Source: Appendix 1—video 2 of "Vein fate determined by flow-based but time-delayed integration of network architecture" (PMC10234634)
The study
The authors image the vein networks of the slime mold Physarum polycephalum, either as whole networks or as close-ups of single veins. They measure vein radius and internal fluid flow over time and ask what governs how individual veins change in size.

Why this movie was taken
It is one of the 12 close-up vein data sets (vein #B), used to measure radius and, by particle image velocimetry, flow velocity. No treatment or genetic change is described and there are no fluorescent markers: this is bright-field transmitted light, and the flow tracers are particles naturally present in the cytoplasm. The network grew between two agar layers. Single panel, one vein segment. Frames were taken in sequences of 5 at 60 ms and 1 long-exposure frame at 2.5 s; the long exposure typically appears as a bright flash. Stated scale 0.48 µm/pixel (unsure whether this holds for the 720 × 720 file). The printed clock runs from 0:00:00 to 0:09:23, but may not be true experimental time: the paper says close-ups lasted about one hour.

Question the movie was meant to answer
How, if at all, do the width of this vein and the flow inside it change over time?

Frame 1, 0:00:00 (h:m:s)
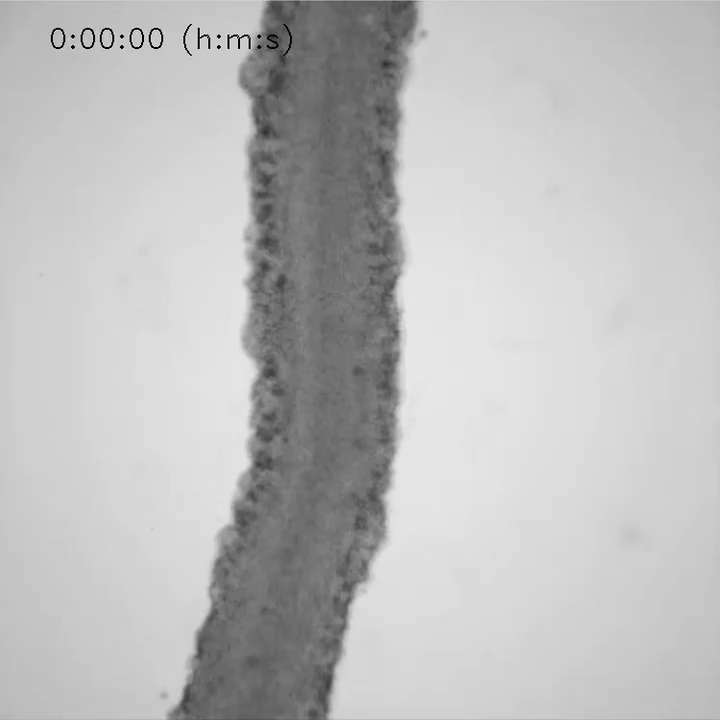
This vein is a tube within one giant multinucleate cell, *Physarum polycephalum*. Its wall is gelled ectoplasm containing actin and myosin, and its core is fluid endoplasm carrying nuclei, organelles and granules. In *Physarum* generally, the wall contracts and relaxes about every one to two minutes, and contractions coordinated across the network drive the endoplasm back and forth (shuttle streaming). Over longer times, veins can also widen, hold their size or shrink away. The experiment asks how this slower change relates to flow, since flowing endoplasm exerts shear on the wall, and pressure from the rest of the network also loads it.

At the start the vein is intact and open. Its wall shows as a dark, granular, lumpy layer on both sides, with small rounded bulges on the outer surface, and it encloses a broad, smoother lumen that fills most of the tube. The whole vein is roughly 70 µm across if the stated scale holds, and no side branch joins it here, so endoplasm probably enters and leaves along its length. Faint lengthwise streaks in the lumen fit streaming endoplasm, but one frame cannot give its direction or speed, nor tell whether the wall is contracting or relaxing.

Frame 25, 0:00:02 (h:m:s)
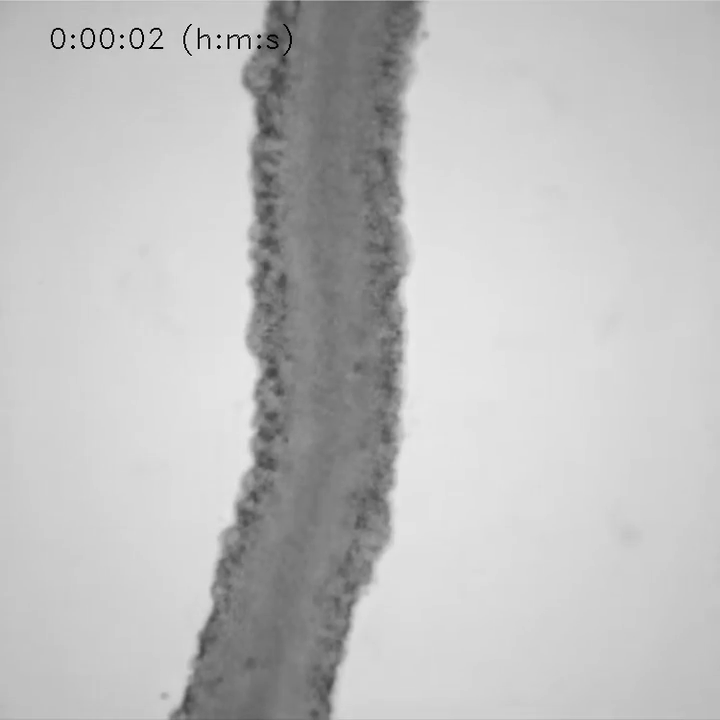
The endoplasm is probably streaming along this vein while the gelled wall holds its place. The granules in the wall and the bulges on its outer surface keep the same neighbours, but the fine pattern in the lumen is completely replaced and draws out into smooth lengthwise bands, with a darker band along the middle. That fits fluid shearing past a fixed wall, although exposure blur could also smooth the texture. Direction and speed still cannot be read.

A few dark granules that appear to lie inside the lumen do not move. They probably sit in the wall above or below the flow, so the projected "lumen" includes stationary ectoplasm.

The vein neither widens nor narrows measurably: both outer edges shift slightly to the same side, which is displacement rather than contraction. The granular layer looks a little broader on one side, but a small change of focus could explain that. This interval is probably too short to show a contraction cycle.

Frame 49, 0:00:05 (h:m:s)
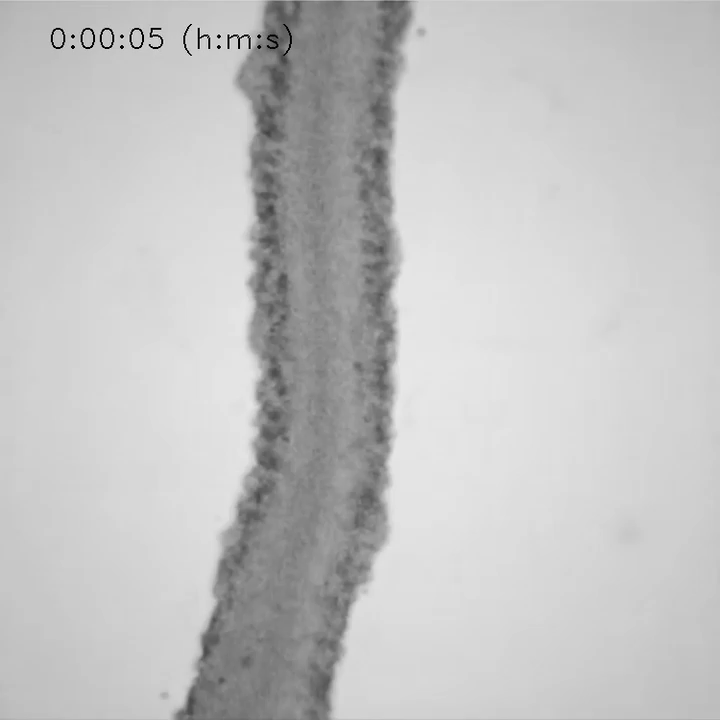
The vein is narrowing slightly, most likely because actin and myosin in its gelled wall are contracting around the endoplasm. One outer wall moves inward while the opposite wall and nearby fixed specks in the agar stay almost still, so the tube loses about 5% of its width, rather than just shifting sideways as before. The lumen narrows and also transmits more light, which fits a shallower column of endoplasm. A squeeze by this wall would push fluid along the vein, but falling pressure elsewhere in the network could also let it narrow passively.

Endoplasm keeps moving: dark granules pass briefly through the lumen, while those held in the wall keep their neighbours. The lumen now looks more finely grained, which could mean slower flow or a shorter exposure; direction remains unclear.

If the movie compresses an hour, these three clock seconds may span roughly 10–20 s, enough for part of a contraction, contrary to my earlier doubt. This is probably rhythmic pumping rather than lasting shrinkage.

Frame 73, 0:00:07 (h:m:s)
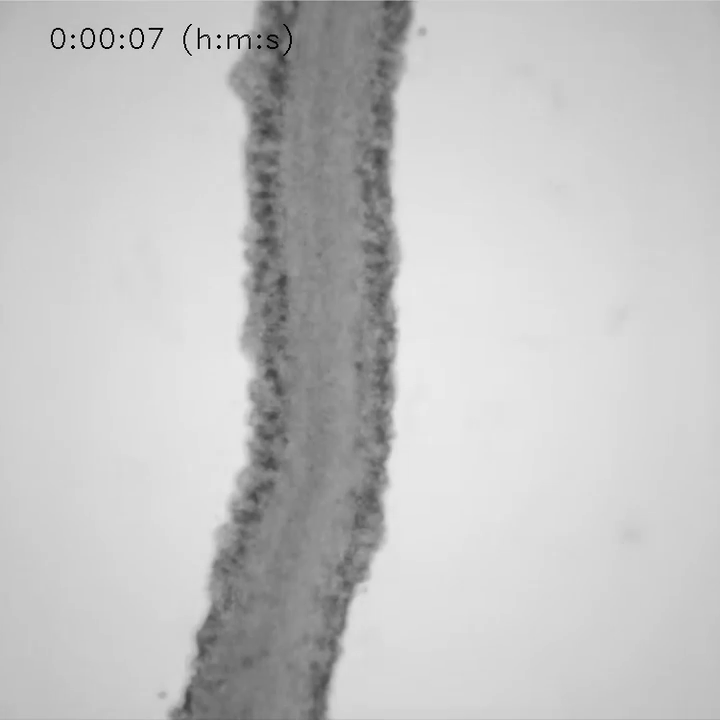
The vein is widening again, most likely because its wall is relaxing and endoplasm is refilling the segment. It regains about 3–4% of its width, somewhat more than half of what it had just lost, which favours rhythmic pumping over lasting shrinkage, although one small, partial reversal does not establish a period. The flanks take turns: the one that drew in before now holds its place, while the opposite one moves outward by about 3 µm. The two sides of the wall therefore seem to contract and relax out of step, so the tube sways sideways as it pulses between agar specks that stay fixed.

Much of the gain is in the ectoplasm: the pale lobes on the outward-moving flank spread, while the visible lumen boundary hardly moves. The wall may be loosening and taking up fluid, or pressure may be flattening the tube so that more of its wall shows in profile.

The lumen looks slightly darker and more even, consistent with a deeper column of endoplasm. Its fine pattern keeps being replaced between wall granules that hold their neighbours, so streaming probably continues, but its direction is still unreadable.

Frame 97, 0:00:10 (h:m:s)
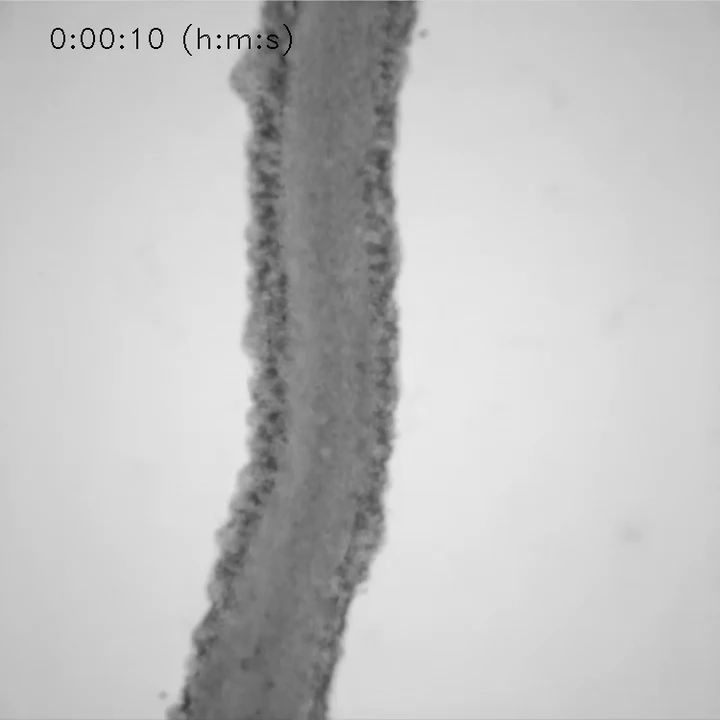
The vein is probably still filling, but now mainly in depth or in the content of its lumen rather than in width. Its width stays where it was after the last widening, with both flanks drifting about 1 µm to the same side, while the endoplasm becomes progressively darker, mostly in the second half of the interval. The agar beside the vein does not darken, so lighting is an unlikely cause. A relaxing wall could let the tube bulge between the agar layers, giving light a deeper column of cytoplasm to cross. Alternatively, the stream may be bringing in endoplasm richer in granules or pigment.

The granular wall on the flank that held still before looks slightly thinner along its inner face, which would fit a wall stretched by filling, although the change is close to the focus uncertainty. The darkening is uneven: a paler lane remains along the opposite wall, so the deepest or densest endoplasm probably lies off-centre.

Fine particles and small pale, vacuole-like bodies are rearranged in the lumen while wall granules keep their neighbours, so endoplasm still moves, but its net direction remains unresolved.

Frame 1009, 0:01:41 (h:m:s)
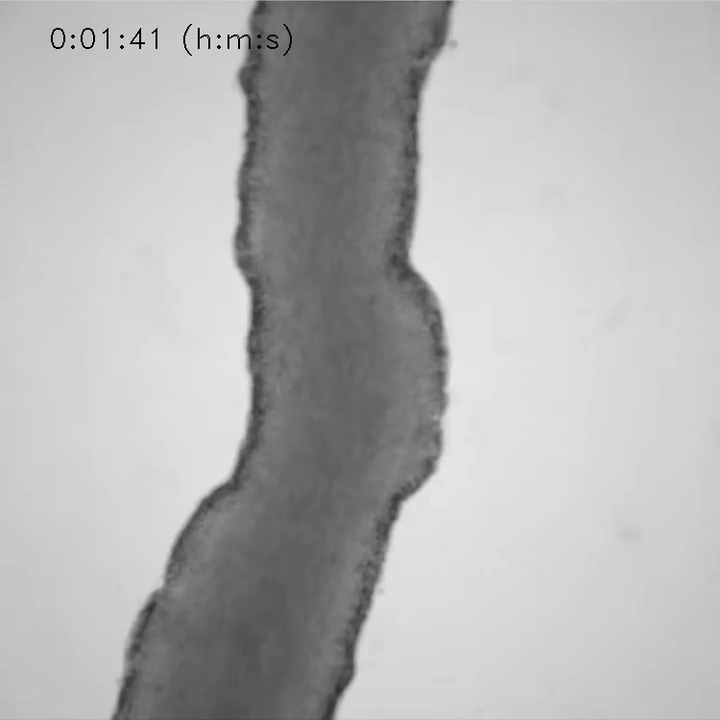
The vein has dilated and remodelled its wall, a slow change lying beneath the rhythmic pumping. It widens little by little over about nine pulses rather than in one jump, and is now roughly 10% to 50% wider depending on position, with a lumen closer to twice as wide. The thick, lobed ectoplasm has become a thin, smoother rim, and it stays thin through the last two pulses, so the thinning is not just one moment of contraction.

Pressure from incoming endoplasm probably stretched a softened wall, but stretching alone should conserve wall material. The rim seems too thin for that, so some gelled ectoplasm has probably liquefied and joined the stream, although flattening of the tube or focus could exaggerate the loss. The lumen darkens as the vein widens, which fits a deeper column of cytoplasm.

Widening is uneven: one flank begins to bulge by about 0:00:30 and the opposite flank, farther along, by about 0:00:40, between sharp notches that persist, perhaps where the wall is stiffer or anchored. Both flanks yield, each at its own level. Whether increased shear triggered this dilation cannot be judged here, but a wider lumen should lower resistance to flow.

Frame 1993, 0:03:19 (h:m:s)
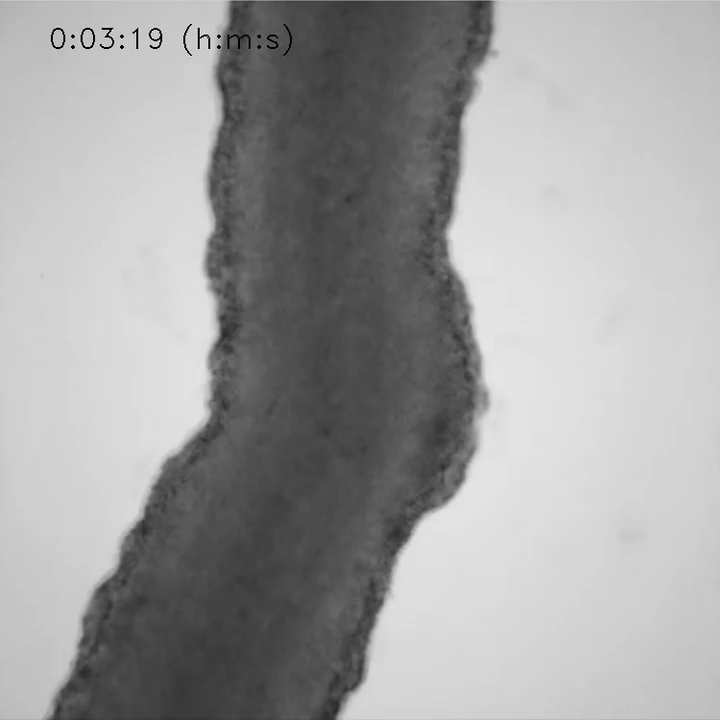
The vein has kept dilating, faster than before, and now carries a heavier wall, so this is growth rather than stretching alone. Averaged over a pulse it is about 30% wider than before, some 120 µm against 70 µm at the start if the scale holds. The endoplasm is darker, which fits a deeper column of cytoplasm.

The ectoplasm is again thick, granular and lobed around a wider lumen. Incoming endoplasm has probably gelled onto it, although fluid uptake could also swell it. A dark granular patch inside the bulge may be cytoplasm collecting where flow is slow. The deep notch on the opposite flank has nearly smoothed out, so the constrictions were not all fixed anchors.

The rhythm slips once: near 0:02:42 the vein pauses instead of narrowing fully and then widens again, while its lumen goes on paling and darkening on an unbroken beat of about 10 clock seconds. The local wall has probably shifted phase relative to whatever alters the lumen.

Within the latest pulse, the wall thins as the vein draws in by about 5%, then thickens as it spreads. Pulse phase thus alters the rim, but the thin rim seen earlier outlasted several pulses. Particles keep passing through the lumen, but flow speed and shear remain unresolved.

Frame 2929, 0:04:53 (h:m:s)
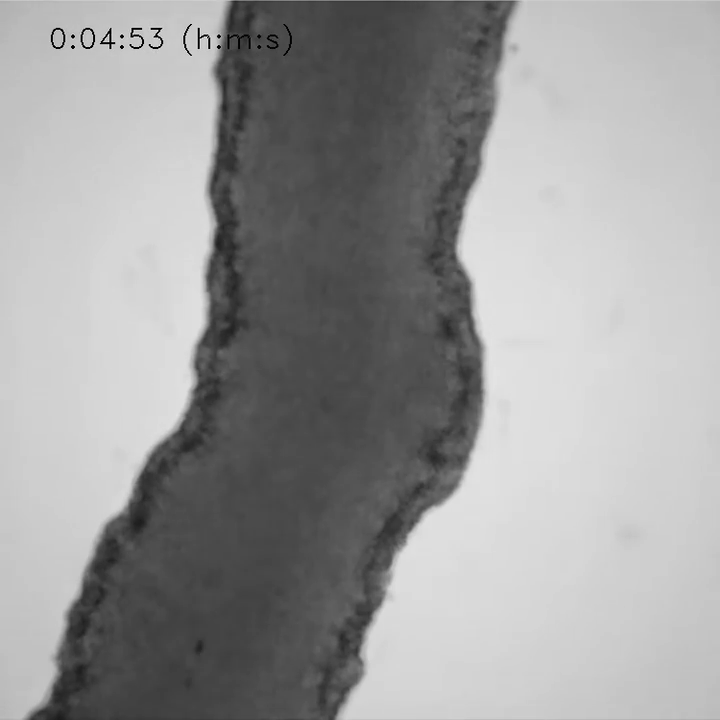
The vein completes its dilation and settles on a plateau. Averaged over a pulse, it widens by another 11% to about 135 µm by roughly 0:03:55, then slips back about 4% and holds, so it is now some 129 µm across if the scale holds, still 4–11% wider than before depending on position. The notch above the bulge persists, so the wall yielded unevenly along its length.

The halt coincides with a missed pulse. From about 0:03:58 to 0:04:08 the vein stays wide along the whole segment, while its lumen keeps darkening and paling on its usual beat. Width pulses then return and grow to 8–9% from peak to trough, against 5–6% before. Their timing has reversed: the lumen was darkest when the vein was widest, but is now palest then. The local wall rhythm has probably slipped by half a cycle. Lumen darkness therefore cannot simply follow width; depth, granule content or flow may set it.

Much of the added width is ectoplasm: a dark, clumped inner layer now lies beneath a paler, smoother outer rim. Granular cytoplasm has probably gelled against the lumen, perhaps stiffening the wall, though focus could exaggerate the layering. Granules still pass through the lumen, but flow speed remains unresolved.

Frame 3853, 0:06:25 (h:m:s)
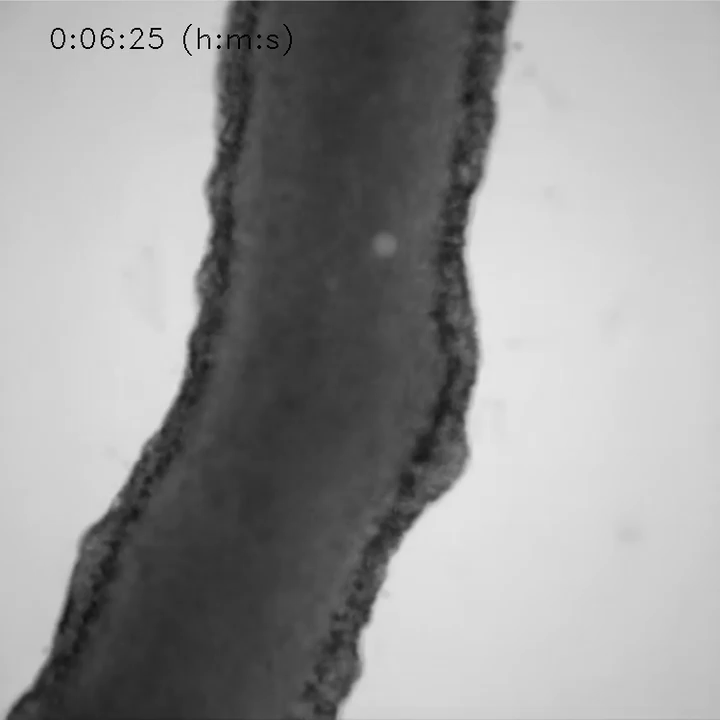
The vein creeps wider and then falls back slightly, so it stays on its plateau. Averaged over a pulse, it gains about 6% by roughly 0:06:05, to some 137 µm, and ends about 3% wider than at 0:04:53; most of this interval shows strong pulses of 8–9%. The tube also smooths its outline: the notch above the bend has filled, the bulge below it has flattened, and the opposite flank has lost its step. This weakens my idea that the notch was stiff or anchored; pressure and wall remodelling have probably evened it out. One pale ectoplasmic lobe remains at the bend.

A pulse is missed again. From about 0:06:15 to 0:06:25 the width barely changes, while the lumen darkens and pales once more, simultaneously above and below the bend. Meanwhile the ectoplasm thickens, especially below the bend, where a pale outer layer covers a dark inner one. The wall may be taking up material or loosening while its rhythm shifts. The dark core with paler lanes beside both walls fits a rounder, deeper lumen, although denser cytoplasm is possible.

A round pale body, probably a vacuole about 10 µm across, appears at different levels of the lumen, consistent with transport by streaming. Without continuous tracking, direction and speed remain uncertain.

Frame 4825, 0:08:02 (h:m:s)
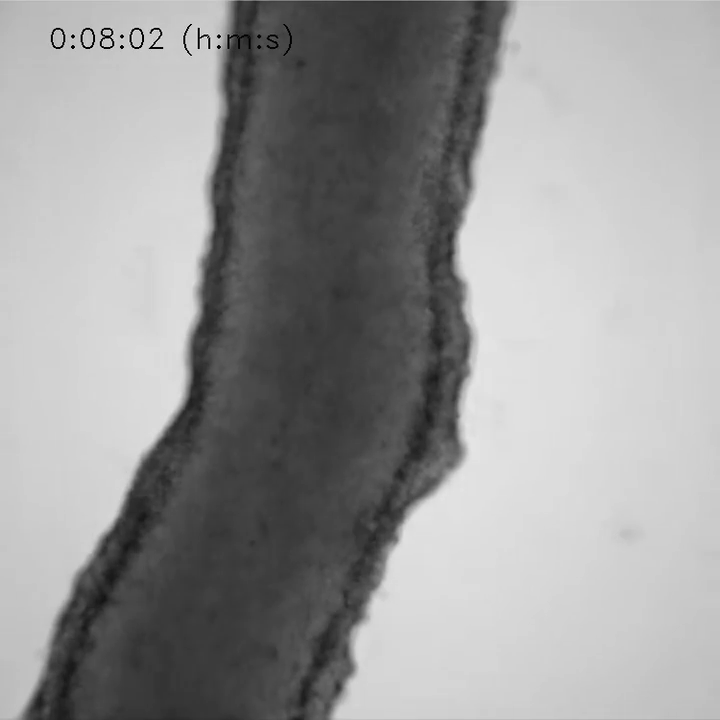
The vein holds its plateau, pulsing by as much as 9–10%, until about 0:07:40, and then draws in. Averaged over a pulse it loses 4–5%, mainly at and below the bend and little above it, and its pulses weaken to about 7%. It remains far wider than at the start.

The wall above the bend changes suddenly. Near 0:07:50, within about one clock second, ectoplasm juts into the lumen as a pointed cap edged by a pale seam, while the outer surface there hardly moves. Over the next pulse the cap becomes a broad, granular inner layer, narrowing the lumen locally by about 10%. So abrupt an onset fits the inner wall layer buckling or peeling as the vein draws in better than gradual gelling alone; endoplasm may have gelled behind it afterwards. The local wall may have been under changing tension, but neither cause nor adhesion is visible.

The inner corner of the bend and the dent above the outer lobe have sharpened, so the smoothing I described was not lasting.

During the latest pulse the lumen darkens and pales again while the width falls and partly recovers by about 7%, so pumping continues. Lower internal pressure or greater wall tension could explain the retreat; neither flow nor shear can be measured here.

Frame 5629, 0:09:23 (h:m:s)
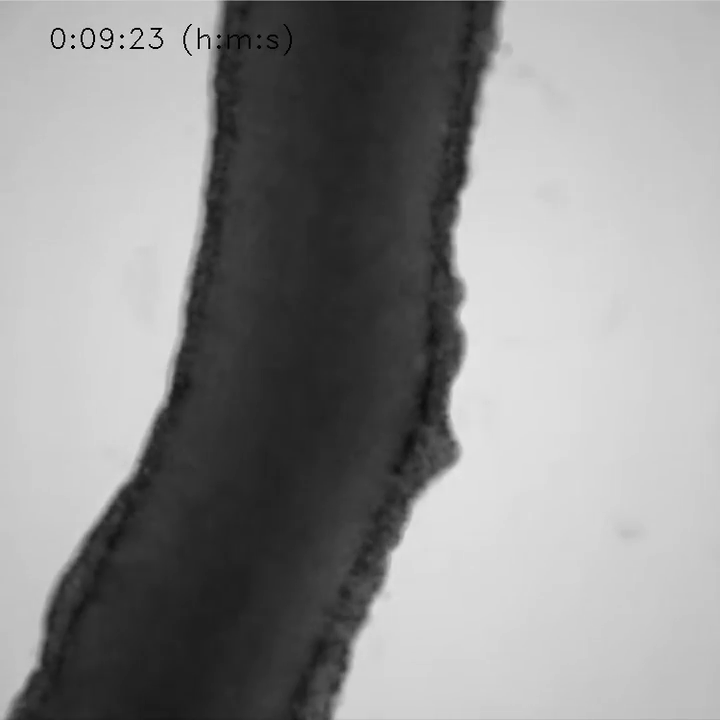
The vein keeps its slightly reduced width to the end. Averaged over a pulse it dips a little further, by about 1% near 0:08:30, and recovers only to about 130 µm, some 5% below its widest but still about 80% above the start. It looks wider now than at 0:08:02 mainly because that moment fell early in a widening stroke and this one falls near its end; the pulses themselves swing by about 7%. The retreat has therefore levelled off rather than reversed.

The lumen above the bend regains about a tenth of its width, because the ectoplasm there is thinner and the inner layer that jutted into it has gone. That gel has probably liquefied back into the stream, although a stretched or unfolded wall could look similar. The inner corner of the bend has filled out, while the outer lobe persists as a granular pocket.

Pumping continues, and the lumen's paling and darkening become deeper. They occur together above and below the bend, and the palest moment now comes about 3–4 clock seconds before the widest, roughly a third of a cycle. Much of the final darkness is therefore pulse phase, though depth and cytoplasmic content cannot be separated. Flow direction and shear remain unresolved, so what drove the dilation cannot be settled here.

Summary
This vein is a tube within one giant *Physarum* cell: a gelled, actin- and myosin-containing wall around streaming endoplasm. In *Physarum*, rhythmic wall contraction drives shuttle streaming, while slower remodelling sets vein size. Both timescales appear here. At first the vein is about 70 µm wide (if the scale holds), with a thick, lobed wall. Pulse by pulse it dilates, faster after about 0:01:41, to some 135 µm by 0:03:55. Its wall is thin at 0:01:41 and thick again by 0:03:19. It then stays near a plateau, widest around 0:06:05, draws in by about 5% near 0:07:45–0:08:10, and keeps most of that loss to the end.

Pulses recur about every 10 clock seconds. The burst schedule makes that roughly 45–50 s, or about a minute if the movie compresses an hour, near the 0.6–2.4 minutes reported in other plasmodia (PMC6478327). The lumen also darkens over the movie, probably because the cytoplasm becomes deeper or denser.

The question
This movie answers it partly. For width the answer is clear: averaged over a pulse, the vein becomes about 75–95% wider, then levels off. Pulses swing by about 5% from peak to trough during early dilation and by 8–10% on most of the plateau, nearly in step along the segment. Compare 0:00:07, 0:01:41, 0:03:55 and 0:06:05. Single frames mislead by several percent because they catch different pulse phases; the kymograph shows one flank only.

For flow, lumen texture is replaced between fixed wall granules, so endoplasm probably streams. Its direction, speed and shear cannot be read from the frames examined, which fall in different bursts, so I cannot say whether flow changes preceded dilation. Velocimetry within the short-exposure bursts is needed.

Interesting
1. The width rhythm slips while the lumen rhythm does not. Near 0:02:42, 0:03:58–0:04:08 and 0:06:15–0:06:25 a width pulse is weak or missing along the whole segment, yet the lumen keeps paling and darkening about every 10 clock seconds. Around 0:03:50 and 0:06:05 it is darkest when the vein is widest; after each of the two later slips its palest moment falls much nearer the widest. So lumen darkness is not a simple gauge of width, and the local wall has probably shifted phase relative to a network-wide rhythm. I am confident of the slips, not of their cause. The first long slip accompanies the end of dilation, possibly by chance. Comparing width, optical depth and flow in neighbouring veins would test it.

2. The wall thins as the vein dilates (0:01:41), then thickens around a wider lumen (0:03:19). Ectoplasm may liquefy, letting the tube yield, then gel again. Actin structures elsewhere in *Physarum* tubes change little within one contraction but convert over tens of minutes (PMC13635908), which suits slow remodelling. I am moderately confident of remodelling, less of gel–sol exchange, since flattening and pulse phase also alter apparent thickness. Phase-matched optical sections and labelled actin would test it.

3. Bulges form on opposite flanks at different levels from about 0:00:30, and the bend becomes more pronounced. Near 0:07:50 a cap of inner wall juts into the lumen within about one clock second as the vein draws in, and it is later lost. The vein may have lengthened and buckled between the agar layers, or its wall may have softened or peeled unevenly. The shapes are clear, their causes uncertain. Tracking wall granules for lengthwise strain and varying agar stiffness would separate these.

